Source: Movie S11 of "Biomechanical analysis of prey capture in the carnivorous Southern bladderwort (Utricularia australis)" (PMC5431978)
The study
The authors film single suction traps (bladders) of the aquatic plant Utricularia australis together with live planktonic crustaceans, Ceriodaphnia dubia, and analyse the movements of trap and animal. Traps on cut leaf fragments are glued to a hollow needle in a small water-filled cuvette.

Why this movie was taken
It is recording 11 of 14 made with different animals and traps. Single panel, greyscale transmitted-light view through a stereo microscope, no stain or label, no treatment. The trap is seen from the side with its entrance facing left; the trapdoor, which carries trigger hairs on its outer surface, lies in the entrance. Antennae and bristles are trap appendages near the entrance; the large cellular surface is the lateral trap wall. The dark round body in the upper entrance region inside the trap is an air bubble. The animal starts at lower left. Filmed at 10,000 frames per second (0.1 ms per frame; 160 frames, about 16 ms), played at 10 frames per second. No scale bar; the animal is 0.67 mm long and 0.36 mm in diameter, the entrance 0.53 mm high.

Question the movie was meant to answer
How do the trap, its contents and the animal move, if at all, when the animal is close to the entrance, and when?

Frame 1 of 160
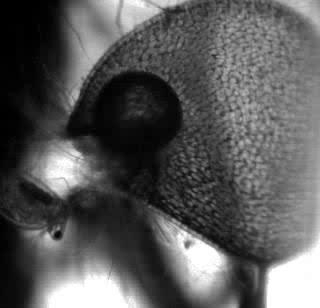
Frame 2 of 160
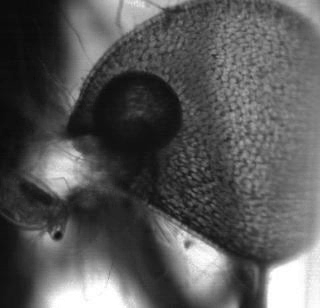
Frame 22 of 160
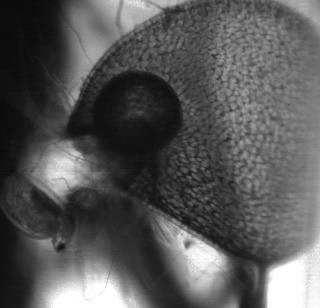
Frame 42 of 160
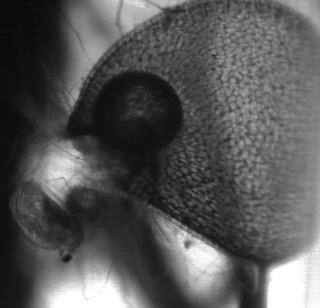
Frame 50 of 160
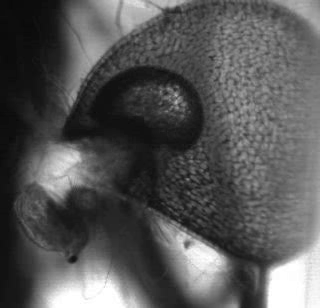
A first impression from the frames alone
The bubble may be a usable internal pressure gauge after all. The bubble is round at both ends of the movie but ends about 8-10% narrower. The summary favours a bubble squeezed flat by the concave walls before firing. Its optics argue against that: a flattened bubble should pass light through a wide central window, as it does in frames 50-87 when distorted, whereas before firing it is almost wholly dark, much as it is at the end when round. If it is nearly spherical both times, its volume falls by about a quarter, and gas law (nearly isothermal at this size and time) implies a stored underpressure of roughly 25 kPa, above the value cited in the notes. Gas dissolution in milliseconds should be negligible. Line-of-sight thickness is not seen, so this remains inference.

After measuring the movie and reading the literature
Trapped bubble looks narrower after bladder trap fires
A gas bubble caught inside a bladderwort suction trap looks about a tenth narrower after the trap fires, but it is also out of round before firing, so the narrowing cannot be turned into a suction pressure; in one sister movie a bubble that comes free shrinks by roughly what the known pressure would give.

Bladderwort traps store suction as a pressure below that of the water outside and release it in milliseconds. A gas bubble inside should shrink as suction is lost. The first reader proposed reading the stored pressure from the bubble in Movie S11, and derived about 25 kPa.

Said first: the deciding test, a view of bubble depth or a known pressure step, cannot be made from these movies.

The narrowing is real in this one event. The chord is 89.6-89.8 px before triggering and 80.3-81.1 px at the end; circle fits give 45.2 against 40.9 px radius. A bubble outside the trap in S5 changes by 1.2% with the same fit, so artefact does not explain 10%.

The premise behind 25 kPa fails. The bubble is round after firing but oval before, 45.2 x 42.2 px, its bottom hidden by the door. It is not almost wholly dark before firing: its bright window is larger and less regular than afterwards. A simple ray trace shows that moderate flattening changes the window only modestly, so the optical argument excludes a flat disc but not the few percent that matter. The window also changes in S4, so it does not prove flattening either. While the door moves, the outline changes by many percent. Depending on the unseen depth, S11 fits anything from no volume change to 30 kPa.

Sister movies help in 1 of 2 cases. In S4 the bubble comes free and its radius falls from 28.2-28.35 to 26.8-26.9 px. As spheres this is about 15 kPa, or about 11 kPa after adding back two small bubbles, sized by eye, that seem to pinch off. The control error is worth 3.5 kPa. Against S4: it is less circular before firing, partly hidden, its window also shrinks, and its radius drifts slowly afterwards. S10 has the same sign, but its scatter covers zero. A review cites 12-14 kPa in two other species. In S11 that would need a depth only 6-8% below the in-plane radius; this is inference.

My reading: ordinary compression mixed with rounding up of a wedged bubble. Unusually strong suction is neither shown nor excluded.

The source paper describes the bubbles and their deformation but says underpressure could not be determined; I found no bubble size in its text or in the figures viewed. Searches found no bubble-based pressure estimate for Utricularia.

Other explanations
1. First reader's reading: spherical both times, about 25 kPa, above published values. About 12%. For: fitted circles give 24-30 kPa. Against: outline not circular before, window differs, S4 gives 11-15 kPa by the same method. Traps differ, so it is not excluded.
2. Shape change alone accounts for nearly all the narrowing. About 20%. For: larger bright window before; in a simple spheroid ray trace a window edge at 0.39 of the radius for a sphere moves to about 0.49 near depth ratio 0.8, the value needed for no volume change. Against: releasing any underpressure must compress the gas (established knowledge). The window test is weak, because S4's window changes by a similar or larger factor, so local lighting and tissue in the path matter.
3. Measuring artefact (focus, magnification, file compression, edge bias): about 3%. S5 control changes 1.2% and the S11 chord spans only 0.2 px in frames 2-32, against a 10% change.
4. Gas loss: dissolution in 10 ms is unlikely (established knowledge). Pinch-off in S11 was not tested: dark specks appear near the stretched bubble tip from about frame 55 and could be small bubbles; if so the true compression is less than fitted.

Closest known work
Nearest opened: PMC4717191 (in part) cites measured pressure differences of 0.14 bar (U. vulgaris) and 0.12 bar (U. stellaris) and says firing may not fully level the pressure; same quantity, other method; bubbles only as something that can short-circuit deflation. What is left as new is only the bubble-size measurement in S11 and S4 and the reason S11 cannot be converted to pressure. PMC5431978 (source, in part): same bubbles, no size or pressure. PMC3103537 (in part): trap width as a linear proxy for pressure; no bubble gauge. PMC8707321 (in part): reference list names Adamec and Poppinga 2016 on critical negative pressure in traps, not opened. PMC5608911 (keywords only): no match. Searches for bubble-based pressure sensing in Utricularia or plants showed none.

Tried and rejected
Free circle and ellipse fits over all angles caught the trap wall and gave false ellipses after firing; replaced by RANSAC and fixed visible arcs. Full-angle least-squares on S4/S10 after firing was thrown off by poor starting centres in several frames; replaced by tracked RANSAC. S10 as an equal replicate: rejected, pre-firing scatter too large. Bright window as a flattening meter: rejected as decisive because it also changes in S4. S1 has no usable bubble; S5's lumen is largely gas and was not used for size.

